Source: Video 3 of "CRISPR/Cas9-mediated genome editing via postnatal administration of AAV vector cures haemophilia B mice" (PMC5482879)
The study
The authors use an AAV8 vector to deliver SaCas9 and a guide RNA to the liver of mice lacking coagulation factor IX, and test several editing strategies. One targets Serpinc1, the gene for the anticoagulant antithrombin.

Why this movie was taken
It is one of three matching movies (wild-type, untreated haemophilia B, treated haemophilia B). This one is the treated mouse: a male with a large F9 deletion, injected intravenously at 7–8 weeks with the Serpinc1-targeting vector. A testicular vein (at least 80 µm wide) in the anaesthetised mouse is filmed by resonance-scanning confocal microscopy (×400) after a 700 nm laser disrupts the endothelium locally. Green: Alexa 488-fibrinogen, reporting fibrin formation. Rhodamine B-dextran and Hoechst 33342 were also injected; presumably red (blood plasma) and blue (nuclei), but the paper does not state these colours. Single panel. Scale bar 20 µm. Frame interval and total duration are not stated; many file frames are duplicates.

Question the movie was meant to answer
Does fibrin signal change at the laser-injured vessel wall in this treated mouse, and if so, where and when?

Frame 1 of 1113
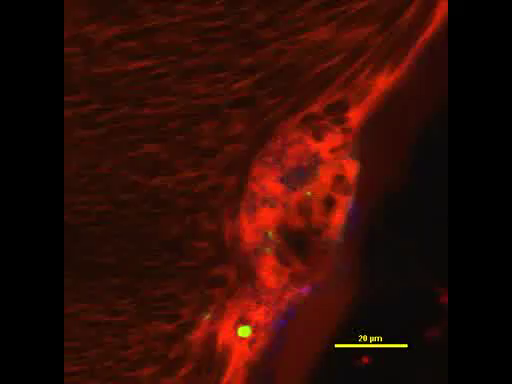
This is a testicular vein in a living mouse, with blood flowing past a thin endothelium that normally keeps clotting in check. When the wall is broken, exposed collagen captures platelets and tissue factor starts thrombin generation; thrombin then cuts fibrinogen into fibrin. Without factor IX, the intrinsic tenase cannot amplify thrombin, so clots are fibrin-poor. Antithrombin normally inactivates thrombin and factor Xa, so editing Serpinc1 in the liver should let the little thrombin that forms act for longer. The laser injury tests whether that restores fibrin at the wall.

Blood is flowing: red cells, which exclude the presumed plasma dextran, streak through the lumen. Against the wall, a mound about 50 µm long already protrudes and the streaks bend around it. Its bright plasma signal and sharply resolved dark cell shapes suggest slow-moving or trapped plasma around blood cells, probably platelets and leukocytes or red cells, so injury has probably already occurred. Presumed Hoechst-stained nuclei lie along the wall beneath it.

Fibrin is almost absent: fibrinogen signal is limited to faint specks in and near the mound, with no mesh. The intense, uniform disc about 4 µm wide near its base could be a local fibrin deposit or labelled cell, but may equally be a laser-target mark.

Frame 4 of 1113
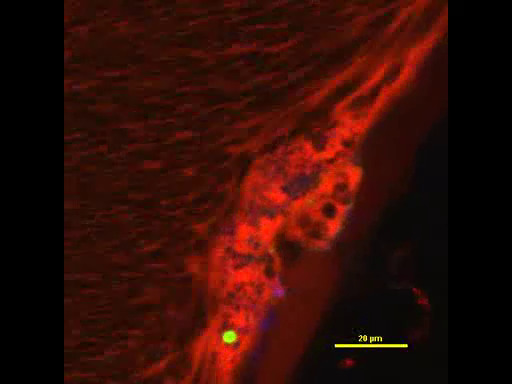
The plug is holding its cells against flow while fibrin stays scarce. A faintly Hoechst-positive cell, perhaps a leukocyte, and the round dark cells beside it keep their places within the mound, even as streaming blood continues past. Below them, toward the bright disc, a broader band along the wall is now filled with dark bodies about 1–2 µm across, a size that fits platelets packed in plasma. This could be platelet accumulation, but most of the change comes in one step as the wall itself shifts, so a new optical plane could have exposed platelets already there.

Fibrinogen signal still shows only a few specks and a faint fringe, without a mesh, so thrombin has not yet built detectable fibrin across this plug. Platelets can adhere without factor IX, so that is no surprise. The disc shifts about 4 µm roughly with the tissue, making my fixed laser-mark reading less likely and a labelled cell, aggregate or compact fibrin deposit more plausible.

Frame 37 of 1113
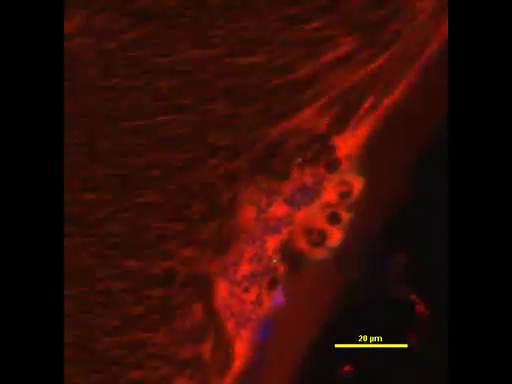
The plug is probably losing material from its blood-facing side, as expected of loosely joined platelets with little fibrin to bind them. The granular, platelet-like mass on the lumen side of the faintly Hoechst-positive cell holds early on, then thins late, leaving dark cells and moving blood there. The wall also shifts about 2 µm at that time, so a change of optical plane could exaggerate the loss. The round cells nearer the wall stay put, consistent with firmer anchorage. In other laser-injury studies, a stable thrombin-activated core likewise lies beneath a looser platelet shell.

The bright disc creeps about 5 µm along the plug while the neighbouring nucleus stays still, then disappears. This corrects my note that it moves with the tissue: it was probably a weakly attached labelled cell or aggregate that detached or left focus. One fibrinogen speck persists in the notch below the round cells and another appears briefly at the eroding edge, but no fibrin mesh forms.

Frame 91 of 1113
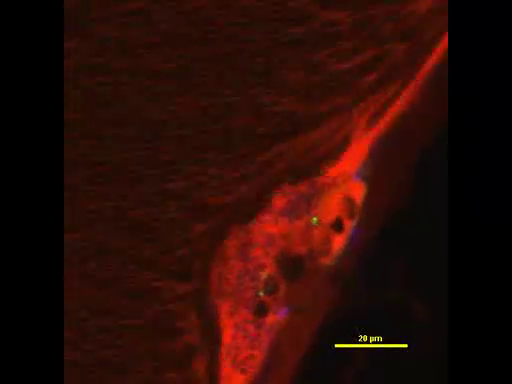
The plug is keeping and probably rebuilding its platelet-rich mass, while fibrinogen signal begins to concentrate at a few points inside it. Granular, platelet-like material again lines the blood-facing side and widens the narrow end along the wall, partly before a step around frame 67 that changes which wall nuclei and round cells are visible. That step looks like a new focal plane, so I can't measure the growth, but the loss I described earlier was at most temporary.

One fibrinogen focus, about 2 µm wide, sits between the faintly Hoechst-positive cell and the round cells. It was faintly detectable before the step, then appears much brighter and holds its place; a second, smaller focus persists deeper in the granular mass. They could be early fibrin on activated platelets, where thrombin is sheltered from flow, or trapped labelled aggregates: similar bright particles pass in the blood, and one at the plug's edge is soon gone. There is still no fibrin mesh.

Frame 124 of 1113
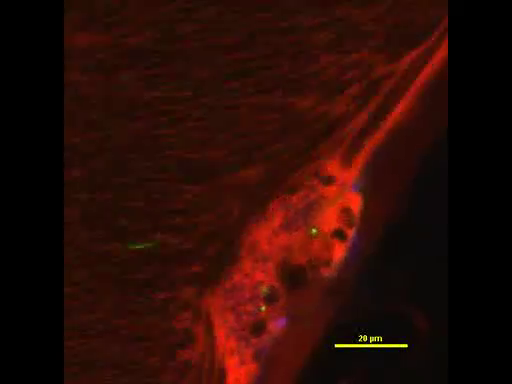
The inner plug is staying anchored and gaining a little fibrinogen signal, while its flow-facing layer keeps deforming. The focus beside the faintly Hoechst-positive cell persists and moves about 3 µm with that cell, the round cells and the wall nuclei, so it is held in the plug rather than passing by. Deeper in, the small focus becomes clearly brighter about midway through the interval and stays so, and a fainter one at the rim of a neighbouring round cell becomes more distinct. This modestly favours local fibrin formation on or between trapped cells, though captured labelled aggregates or slight focus changes could look the same. No strands link the foci.

The platelet-like outer layer flattens along its middle and its shoulder shifts along the wall, suggesting loosely bound platelets yielding to flow. Dark cells, probably red cells, lodge only briefly near the narrow tip. The fibrinogen-positive streak in the lumen appears in a single view and is probably a fast-moving labelled particle, not a fibrin fibre.

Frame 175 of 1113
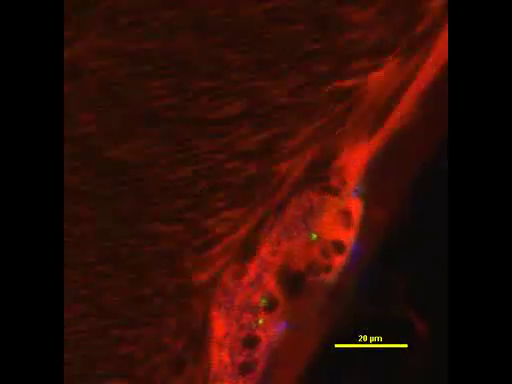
The plug's flow-facing platelet layer is being reshaped and partly stripped, while its inner core holds. The granular, platelet-like material withdraws from the narrow end by roughly 6–8 µm, and moving blood and bright plasma take its place. The middle of the layer bulges briefly, then thins into a waist beside the large dark cell. The wall nucleus at the narrow end moves only about 1 µm, so tissue drift doesn't explain this. Platelets may be detaching or being pushed along the wall: the two deeper fibrinogen foci and a nearby round cell slip about 2–3 µm relative to their neighbouring nucleus, in the direction the shoulder moved earlier.

All three foci persist, so they are well retained. However, the one at the round cell's rim brightens and then fades, and the deepest splits into several specks before looking compact again. That weakens my earlier suggestion of a fibrin gain: small focus changes or shifting labelled aggregates fit equally well. No mesh yet braces the outer platelets.

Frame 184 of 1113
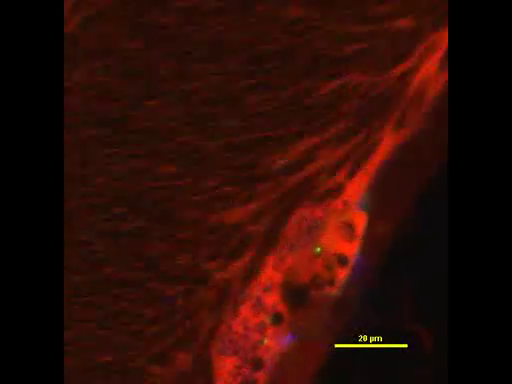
The flow-facing, platelet-like layer is still creeping along the wall past a better-anchored core. Its shoulder slides several micrometres further away from the narrow end, mostly before a late 4 µm jump that carries wall nuclei and plug together and is therefore tissue movement. Relative to the nearest nucleus, the dark cells deepest in the plug also end about 2–3 µm further along, while the cells around the faintly Hoechst-positive cell hold their arrangement. Drag from the blood probably shears weakly joined platelets there. Dark cells, probably red cells, lodge at the narrow tip and are soon swept away.

The fibrinogen focus beside the faintly Hoechst-positive cell stays compact and bright, but the one at the round cell's rim fades before the jump and is almost gone, and the deepest dims. Labelled material moving out of focus or washing away could explain this. Fibrin is not visibly accumulating, so the plug still appears to be held mainly by cell adhesion.

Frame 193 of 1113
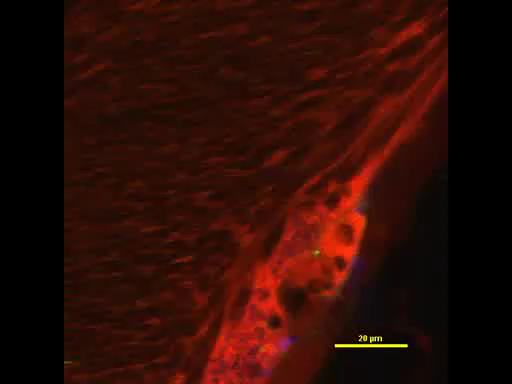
The plug's anchored core is holding while loose cells come and go around it, and it is still gaining no visible fibrin. Dark cells, probably red cells, settle into the plasma-rich pocket at the narrow tip, are largely replaced by bright plasma, and then two or three more appear there. This turnover suggests slow or recirculating flow that traps cells briefly, without enough fibrin to bind them.

The flow-facing, platelet-like layer keeps sliding away from the narrow tip. Its shoulder smooths out and passes beyond the visible field, and the deepest dark cell becomes hard to see late on. The nearby wall nucleus and round cell shift together by only about 1 µm, so drift explains little of the shoulder's movement, though focus may affect what is visible deeper.

The fibrinogen focus beside the faintly Hoechst-positive cell stays but dims slightly. The deepest focus fades to less than half its brightness, yet a faint speck keeps its place beside the wall nucleus, so it is still held; a small focus change or thinning of the labelled material could explain the fading.

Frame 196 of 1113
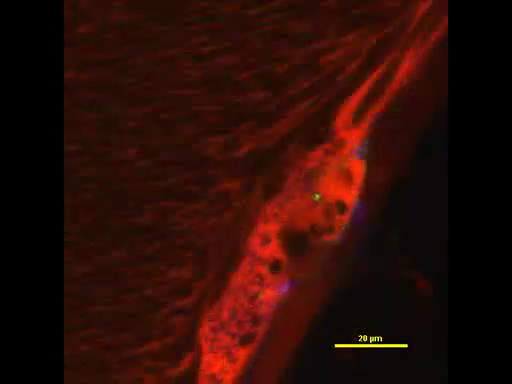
The plug keeps its anchored core and still shows no fibrin mesh, even in a stretch not seen before. Tissue movement or reframing carries the wall nuclei and plug about 15 µm together, almost all of it late, so this isn't sliding along the wall. It shows that the plug extends for at least 75 µm: the platelet-like layer I described as passing beyond view continues there around dark cells, with bright plasma at its far end. Its only fibrinogen signal is the deepest focus, still a faint speck near the wall nucleus.

The fibrinogen focus beside the faintly Hoechst-positive cell moves with its neighbours, so it remains firmly held. It looks brighter and rounder, about 2 µm wide, but a nearby round cell blurs in the same step, so a focal change could explain this without new fibrin.

At the narrow tip, the dark, probably red cells bunch together, then give way to smaller granular bodies. Flow may have cleared them and exposed or delivered platelets, although refocusing could contribute.

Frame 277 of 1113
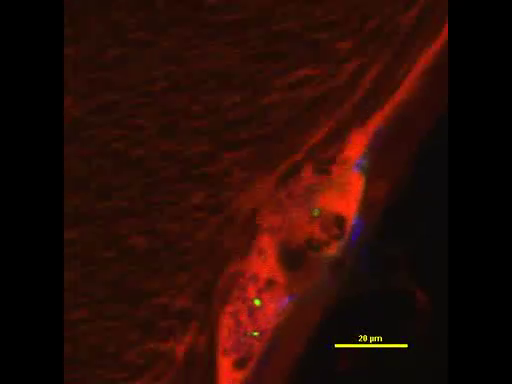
The plug's platelet-rich stretch regains fibrinogen signal, mostly at sites already marked earlier. The deepest focus, faint beside the wall nucleus, brightens in place, then a second returns at the rim of the same round cell where one faded before; both are strong by midway and persist. The wall nuclei sharpen and blur in turn while the foci stay visible, so focus alone is a weak explanation. Local thrombin generation on activated platelets, prolonged by reduced antithrombin, would fit, but retained labelled aggregates turning back into view fit equally well: each is only about 2 µm across, and no mesh links them.

The upper focus creeps roughly 4 µm and the lower about 6–7 µm along the wall relative to that nucleus, away from the narrow tip, so the surrounding platelets are still yielding to flow. The flow-facing layer is reshaped too: it first thickens and smooths, then narrows to a waist while its far shoulder bulges into the lumen.

The focus beside the faintly Hoechst-positive cell merely follows the tissue's roughly 5 µm shift and dims. A faint fibrinogen fringe also starts to show where the round cells meet the wall.

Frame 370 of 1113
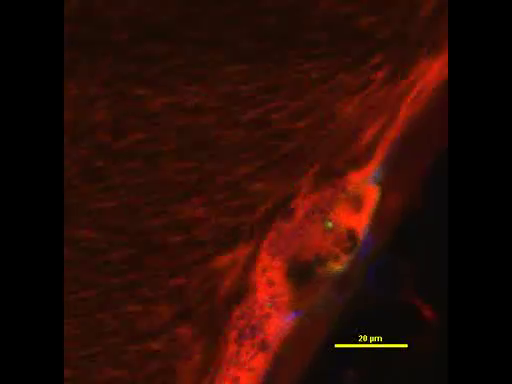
The plug's platelet-rich layer is now sliding along the wall and carrying its fibrinogen foci out of view, while the core stays anchored. The two foci move away from the narrow tip together. The upper one covers about 20 µm relative to the nearby wall nucleus, faster late on, and neither remains in view. A dark cell at the waist creeps the same way. The foci were therefore riding on yielding material, whether small fibrin deposits or labelled aggregates, and were not bracing it to the wall. Granular platelet-like material still fills that stretch, so the layer is being replenished or stretched.

The focus beside the faintly Hoechst-positive cell holds its place with the core. The diffuse fibrinogen fringe on the round cells' wall-facing side strengthens gradually, by more than half over the interval, while signal in the flowing blood stays level and the round cells do not sharpen. Early fibrin in that sheltered zone is therefore the likelier reading; nuclei shift and blur in the last step, so refocusing may add a little. A large labelled particle crosses the lumen once; its origin is not visible.

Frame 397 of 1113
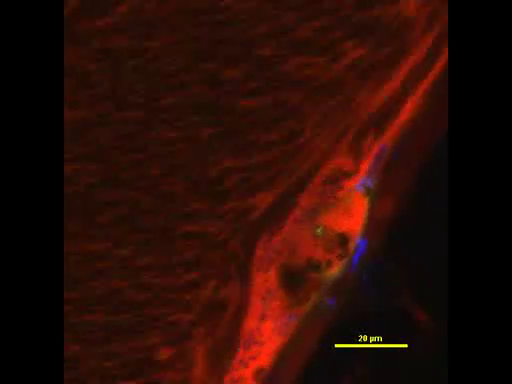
The inner plug stays attached while its flow-facing platelet layer is smoothed and thinned, and still no fibrin mesh secures it. The wall nuclei, the round cells and the fibrinogen focus shift about 2–3 µm together early on, so the core isn't sliding. The waist in the platelet-like layer straightens, and the stretch beyond it narrows by several micrometres, probably as flow carries away loosely bound platelets. At the narrow tip, bright plasma and dark cells change from view to view, fitting brief trapping rather than a stable addition.

The fibrinogen focus dims, and the fringe under the round cells dips by about a tenth and looks finer, without falling back to its earlier level. The nuclei sharpen over the same period, so a changed focal plane could explain the dip. The wall-facing signal is thus retained rather than lost, as a small early fibrin deposit would be, but it makes no clear gain here. Brief fibrinogen-positive streaks in the lumen are probably passing labelled particles, none of which is seen to lodge on the plug.

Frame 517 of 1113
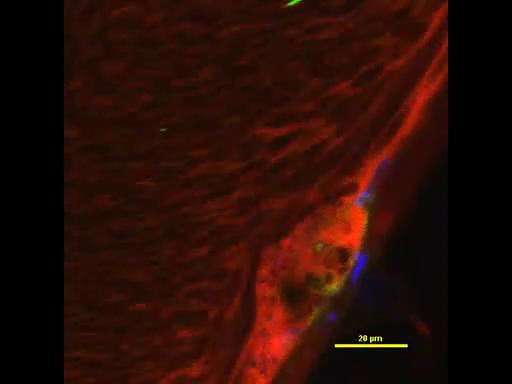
The plug is now probably laying down fibrin at its base, where it meets the injured wall. The fibrinogen fringe on the wall-facing side of the round cells climbs steadily and nearly doubles in strength. It extends as a thin, uneven line for about 30 µm along the wall, from the bright plasma pocket past the deepest dark cells. The cells stay equally sharp and signal in the flowing blood stays level, so neither focus nor a rise in circulating tracer accounts for the gain. Trapped fibrinogen or dye leaking into the wall remains possible.

This location makes sense: exposed tissue factor should start thrombin generation there, shelter from flow would retain it, and less antithrombin would prolong its action.

The focus beside the faintly Hoechst-positive cell only flickers. The platelet-like outer layer loses material at the narrow tip, and its middle narrows, then refills, so fibrin does not visibly brace it. Labelled particles pass in the lumen without visibly lodging.

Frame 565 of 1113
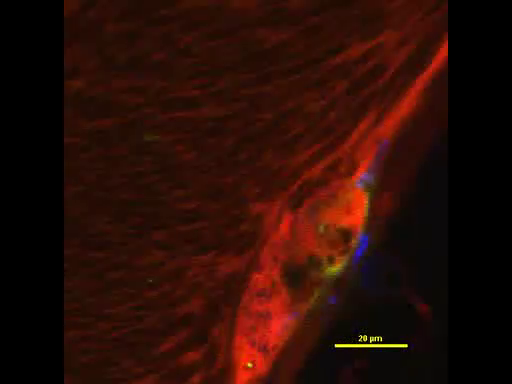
A leukocyte is probably being slowed along the endothelium and onto the plug by weak adhesion while blood streaks past. This round, Hoechst-positive cell, about 6–7 µm across, appears on the wall beyond the narrow tip at about frame 541 and brakes as it comes in: roughly 10 µm in the first two frames, then about 4, then 1–2 µm per two frames as it rides about 6 µm over the plug's shoulder. By frame 561 it is gone. P-selectin on activated platelets and endothelium could slow it this way, though slow flow close to the wall and plug alone might. Its direction matches the platelet layer's creep, supporting drag by the blood as the cause.

The fibrinogen line at the plug's base keeps building: it strengthens by about a fifth beneath the round cells and along the plasma pocket, while the stretch past the deepest dark cells holds steady. The flow-facing layer thickens, then thins near the tip while bulging farther along, so it is still unbraced. A bright fibrinogen spot there appears only as tissue shifts about 5 µm, so it may have been out of view, not newly formed.

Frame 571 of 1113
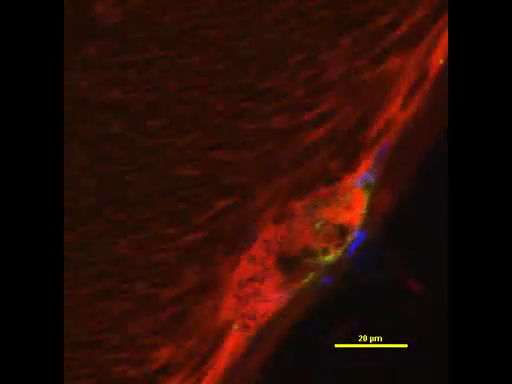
The fibrinogen at the plug's base stays with the wall as the tissue is jolted, supporting a wall-attached deposit. Nuclei at the narrow tip barely move, the small wall nucleus beneath the plug shifts about 5–6 µm and the far end about 11 µm, almost all in the last view. The image is scanned line by line from the tip downward, so this graded offset is what a tissue jump during the scan would give; it is not good evidence that the vein bends or that the plug shortens. The fibrinogen line keeps its place under the round cells, tracing their edges like thin fibrin between cell and wall. The squeezed image could make it look finer, and it isn't clearly longer.

The small fibrinogen spot in the far platelet mass stays about 28 µm from that nucleus until the last view, so it is carried with the tissue rather than creeping with sheared platelets. It dims, showing no fibrin growth.

The flow-facing platelet layer turns ragged, then smooth, and still has no fibrin cover. The plug's far end comes into view, tapering into bright, probably slow plasma; its apparent 57 µm length is compressed by the same movement, so I can't read platelet loss from it.

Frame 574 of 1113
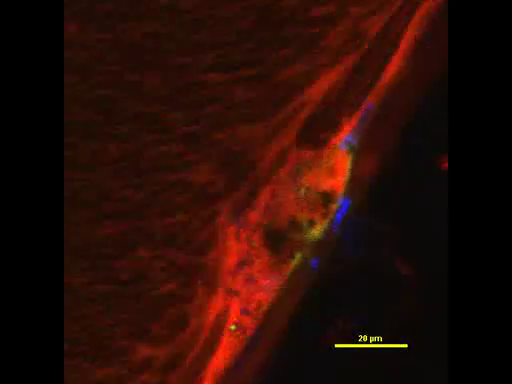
The plug, its wall nuclei and the fibrinogen at its base complete one shared tissue jump, so the deposit is carried with the wall. This time the tip end moves: nuclei there shift about 11 µm and the one beneath the round cells about 9 µm, while the far fibrinogen spot barely moves, having already shifted in the previous view. Added over the two steps, all of them travel about 12 µm in the same direction. The vein is therefore not flexing, and the plug's apparent 10% lengthening is only recovery from an image squeezed during the scan.

The line still hugs the round cells and plasma pocket, without clear gain over this brief moment, and leaves a gap past the deepest dark cells. A changed focal plane could make that gap more visible; mechanical strain is not needed to explain it. The far spot brightens again, so its earlier dimming was not loss.

A dark pocket, probably red cells, appears on the plug's shoulder at the narrow tip, with plasma streams bending around it. The flow-facing platelet layer remains without visible fibrin cover.

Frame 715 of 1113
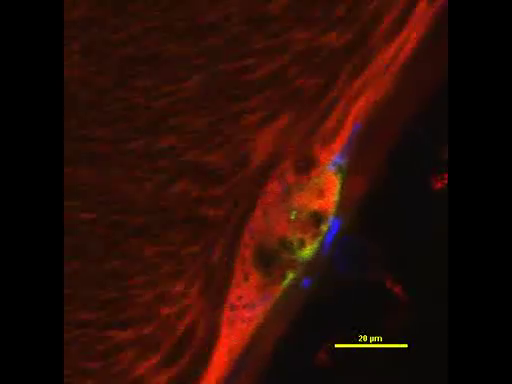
The plug is steadily adding fibrin at its base, while its blood-facing platelets remain expendable. The area of fibrinogen signal roughly doubles, and the band under the round cells becomes about half as bright again, climbing through the whole interval. The nuclei and plug shift about 6 µm together and some cells sharpen, mostly early, so part of the first gain may be focus, but most of the rise follows in a stable view while signal in the flowing blood hardly changes. The line also strengthens along the plasma pocket, and signal wraps into the gaps between the small dark cells. That pattern fits thrombin acting in sheltered plasma between cells and injured wall. The gap past the deepest dark cells persists, so the deposit remains discontinuous.

The focus beside the faintly Hoechst-positive cell brightens but still flickers. The far spot creeps about 3 µm further along the wall and is lost by about frame 591, through detachment or a changed plane.

The platelet-like layer bulges midway, then thins late from about 14 to 8 µm beside the large dark cell, probably by shedding or displacement of loosely bound platelets. No fibrin cap holds it.

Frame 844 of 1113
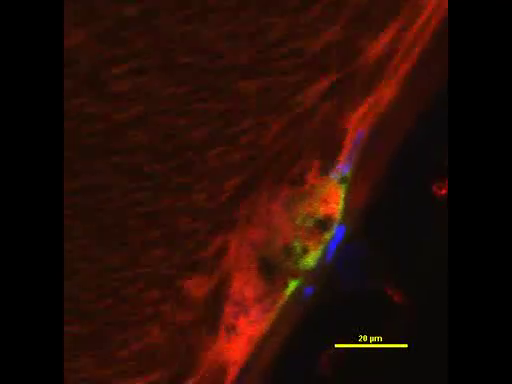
The plug is now probably extending its wall-attached fibrin, even as blood keeps reworking its outer platelets. Past the persistent gap near the deepest dark cells, the fibrinogen segment brightens and lengthens by roughly 5–8 µm along the wall, away from the narrow tip, gradually over several views. Wall nuclei stay similarly sharp and shift only 2–3 µm with the plug, so tissue movement doesn't explain this. Thrombin probably persists in sheltered plasma there and is carried along the wall, as reduced antithrombin would allow, although spreading of trapped fibrinogen remains possible.

Fibrinogen signal also becomes broader and more diffuse among the round cells, where the compact focus loses its outline. Fibrin could be growing inward, but the large dark cell blurs late, so refocusing may contribute.

The flow-facing layer bulges, becomes notched, smooths, then ends ragged and still without a fibrin cap. A dark blood cell sits near the far end for several views and then is no longer distinct, so trapping there appears brief.

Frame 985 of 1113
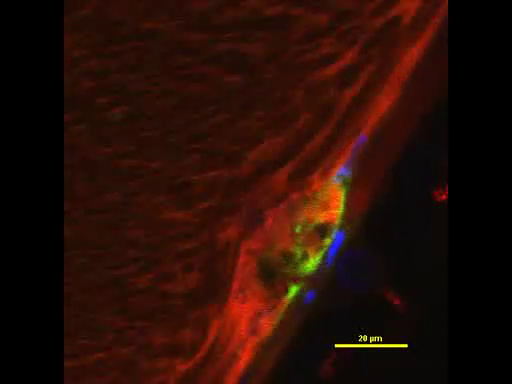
The plug keeps laying down fibrin, now inward among the core's cells as well as against the injured wall. Fibrinogen signal between and around the round cells rises by about half, sharpening from a diffuse haze into specks and cell outlines, and the band beneath them brightens by about a third. The wall nuclei shift only about 1 µm and are no brighter, and signal in the flowing blood stays nearly level, so focus explains little of this. Thrombin probably persists in the still plasma between these cells, where the escape of clotting factors into the flow is slow.

Past the gap, the fibrinogen segment stays put and brightens. Its bright part hardly lengthens, so growth there is now mostly thickening rather than spread along the wall.

The platelet-like layer bulges midway, then flattens into a smooth slope, probably as blood displaces loose platelets. Dark blood cells near both ends, and a fibrinogen spot in the far platelet mass, each appear only briefly, so little is captured there and no fibrin cap forms.

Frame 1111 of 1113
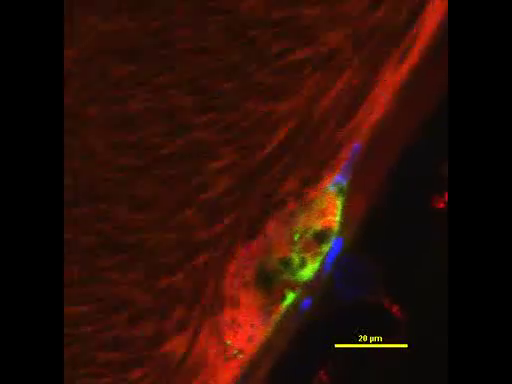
The plug is still gaining fibrin at its base and core when the movie ends, and its platelet layer is still yielding to flow. The fibrinogen band under the round cells and the signal among them each brighten by about a fifth, and the segment past the gap by about a third, while all shift about 2–3 µm with the wall nuclei. The deposit does not clearly reach further along the wall. Continuing gain and retention despite flow favour wall-bound fibrin over washed-in fibrinogen, though trapping isn't excluded.

The blood-facing layer is notched near the narrow tip, refills, then ends as a thin slope there, while its far stretch bulges and fills with granular, platelet-like bodies in bright plasma. Platelets are probably pushed along the wall, with new ones possibly joining. Small fibrinogen specks come and go in that far mass and end as a loose cluster, perhaps aggregates carried by the creep, not a fibrin cap.

Overall, fibrin signal does increase in this mouse: slowly but steadily through most of the movie, at the sheltered base and core, with no plateau. Lower antithrombin could explain this, but this movie alone cannot show that the editing caused it.

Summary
Injury to a vein exposes collagen and tissue factor: platelets adhere, and thrombin converts fibrinogen into fibrin. Without factor IX, thrombin is poorly amplified; reduced antithrombin should let the little that forms act longer. A cell-rich plug, probably platelets with trapped blood cells, already sits on the wall at frame 1, with only fibrinogen specks and a bright disc that is gone by about frame 29. Through about frame 400, its inner core stays anchored while flow shears, strips and refills the outer platelet-like layer. Compact fibrinogen foci brighten and fade; two ride about 20 µm along the wall with sliding platelets and none grows into a mesh. Meanwhile a faint fringe appears at the base after about frame 200, dips slightly near 390, then climbs steadily to the end. It spreads along the plasma pocket and past a gap, and from about 715 fills in among the core's round cells. A 12 µm tissue jump at 571–574 carries wall and deposit together. At 1111 the signal is still rising, while the outer layer remains uncapped and deformable.

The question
Yes: fibrinogen signal increases at the injured wall, gradually and locally. Frames 1 and 175 show only specks or foci; 277 and 370 show a growing fringe, slightly reduced at 397; 517 shows a thin wall-attached line; 715, 844, 985 and 1111 show an ever stronger, discontinuous deposit, finally about 45 µm long, beneath and between the core's cells. The signal area grows about fivefold from 565 to 1111 (roughly 55 to 300 µm²) while signal in the flowing blood rises less than a tenth, so neither more circulating tracer nor focus is a sufficient cause. In the matching movies, the wild-type deposit rises steeply from about frame 380, whereas the untreated mouse's plug is swept off by about frame 150–180 and its wall gains only a slow, faint haze, less than half as bright at the end. That haze means some of the signal here could be trapped fibrinogen or residual clotting. One mouse each, unknown intervals and possibly different gain prevent a firm comparison; the moment of injury isn't visible, and this movie alone cannot show that editing caused the increase.

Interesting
1. The outer platelet-like layer slides along the wall past a stable core (frames 124–370). In other laser-injury work, a packed, activated core that retains thrombin lies under a looser, less activated shell [PMC6899896]. I'm fairly confident of the slippage, less of the cause. Label platelets and P-selectin, and vary flow or block P2Y12.

2. Fibrin-like signal outlines round cells in the core but leaves a gap beside the deepest dark cells (571–1111). Those round cells might supply tissue factor or simply shelter thrombin; the gap could mark intact endothelium. The pattern is clear, the explanation speculative. Use z-stacks with fibrin-specific antibody, tissue factor, leukocyte and endothelial markers.

3. A Hoechst-positive cell, probably a leukocyte, brakes from about 10 to 1–2 µm per two frames as it reaches the plug's shoulder, then leaves (541–561). Activated platelets may slow leukocytes, or flow may simply be slower there. Confidence is low: it is one cell at an unknown speed. Label neutrophils and monocytes, film at known intervals, and block P-selectin or PSGL-1.

